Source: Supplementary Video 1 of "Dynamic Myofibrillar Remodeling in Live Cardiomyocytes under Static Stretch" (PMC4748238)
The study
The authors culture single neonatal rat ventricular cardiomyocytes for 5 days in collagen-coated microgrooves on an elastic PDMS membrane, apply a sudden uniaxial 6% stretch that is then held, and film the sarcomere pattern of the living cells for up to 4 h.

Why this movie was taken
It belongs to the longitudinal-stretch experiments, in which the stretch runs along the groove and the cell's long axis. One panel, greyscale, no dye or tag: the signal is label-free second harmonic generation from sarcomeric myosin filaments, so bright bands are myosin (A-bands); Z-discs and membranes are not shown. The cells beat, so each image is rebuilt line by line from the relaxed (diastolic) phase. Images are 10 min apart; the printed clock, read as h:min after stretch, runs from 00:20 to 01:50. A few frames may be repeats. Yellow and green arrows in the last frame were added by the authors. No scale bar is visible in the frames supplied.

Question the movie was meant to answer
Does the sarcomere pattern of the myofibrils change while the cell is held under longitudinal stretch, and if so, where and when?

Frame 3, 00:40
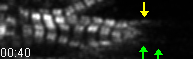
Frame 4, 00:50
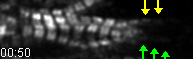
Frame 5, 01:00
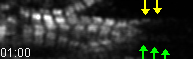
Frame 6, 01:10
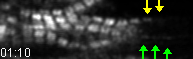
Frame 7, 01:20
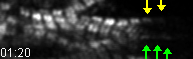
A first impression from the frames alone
A periodic myosin strand appears beyond the mature myofibrils, several patches at nearly the same time. Frames: the close-up is near background at 00:20-00:30. Weak patches at very roughly sarcomere spacing appear by 00:50, narrow into a line by 01:10, and then persist. The strand is not visibly continuous with any sharply banded myofibril. Its outer patches strengthen over the same interval as its inner one, whereas the upper myofibril fills from the inside out. Inference: myosin may be loading along a long pre-existing actin bundle (template-like), while the neighbouring strand extends end to end, so two assembly modes may coexist within a few micrometres in one cell.

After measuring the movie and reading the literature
New heart-muscle bands appear, outer ones later
In one stretched heart cell a faint row of new myosin bands does appear beyond the old muscle fibres, but the outer band gains signal later than the inner ones, and the authors already counted these bands one by one.

What could not be tested comes first: without z-planes, actin or Z-disc signal, neither true assembly nor a pre-existing bundle can be shown. What follows concerns one strand in one cell.

A heart muscle cell held at 6% stretch is said to lengthen its myofibrils by adding sarcomeres at the ends. The first reader saw a thin myosin strand beyond the middle fibril and proposed that several patches load together on a ready-made bundle, while the upper fibril extends unit by unit.

The strand is real. Three of four patches rise well above empty strips, by about 21, 10 and 13 SD at 01:10; the fourth stays near 3 SD. It is visible without arrows in Fig. 3A. Sarcomere spacing is only approximate, since peaks move between frames.

Timing goes partly against the claim. Patches two and three become detectable together at 00:40-00:50, while patch one shows signal from the start, helped by glow from the middle fibril. Half-plateau times are 32, 41 and 61 min, in that order in 12 of 12 variants. Shared brightness changes could distort these, so I compared ratios between patches. The third patch still lags: its ratio to the second early on is 0.56 of its later value (0.38-0.81). The first and second do not separate (0.96, 0.74-1.22). So strict one-by-one filling is not shown either. The third patch ends no dimmer than the second, and the faint fourth does not lag it. The upper strand is also staggered (at or before 20, 32, 87 min), which removes the contrast between two modes.

Focus is the serious rival. The strand shifts three rows, changes width and flickers with an upper band, and some mature areas fluctuate too. The ratio test argues against a uniform focus change, but not against a tilted strand entering from its inner end. The stored planes 2 µm away would decide.

None of four other movies shows a detached end strand filling together. Video 2, the only other one that could be timed, fills outwards with ties (83, 89, 117, 116, 132, 136 min).

The paper already numbers this strand as end addition and discusses near-simultaneous addition for side-by-side growth. PMC6307863 sets out the template prediction and the focus warning. Left as new is only the patch timing. Verdict: ordinary end addition already in the paper, possibly with a focus contribution; low interest.

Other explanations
1) Focus or tilt brings an existing strand into plane: 18% as main cause; likely a partial contributor. The needed test, z-planes, cannot be run: planes 2 µm above and below were stored but are not published. For: strand row moves 40 to 37, width changes, L1-L3 co-vary with an upper band, r 0.76-0.92 over only 5 frames (that band also brightens over time); mature areas fluctuate too (whole mature box 83-113, upper right 81-118); Video 2 dims and recovers at all end positions between frames 7, 8 and 10. Against: the brightest mature area is steady (129-144) and the L3 lag survives the ratio test. A tilted strand entering from its inner end could still imitate that lag.
2) Template-like loading of a group on a pre-existing bundle: 10%. For: L1 and L2 strengthen together, L2 and L3 become detectable together, and in Fig. 1D (another, fixed cell) a thin alpha-actinin line runs beyond the striated part. Against: L3 lag. Needs actin or Z-disc label; cannot be run.
3) Two modes side by side: not supported; upper and lower strands are both staggered (1 strand each).
4) Arrow or display artefact: rejected; Fig. 3A shows the strand without arrows.

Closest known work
PMC4748238 (opened, whole text): same strand, already numbered as serial end addition; only the intensity timing is left as new. PMC6307863 (opened in passages): human iPSC cardiomyocytes; says the template model predicts near-simultaneous sarcomeres along a stress fibre, shows muscle stress fibres acquiring sarcomeres, and warns that sarcomeres coming into focus can pass for assembly. Same question with actin and myosin labels; differs in species and absence of stretch. PMC9663467 (passages): costameres and myofibril growth; the passages seen had no end-strand timing. PMC12239948 (abstract only; not opened): sarcomere division in fly muscle, a different route.

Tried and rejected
Stable patch period: peaks move between frames. L4 timing: too faint, 30-67 min by method. Strict one-by-one order for all patches: L1 and L2 are not separated by the ratio test. Video 2 detached patch at x~230: that part of the image was blank before 02:20, onset not testable. Two modes in one cell: not supported. Rows below 48: covered by arrows.

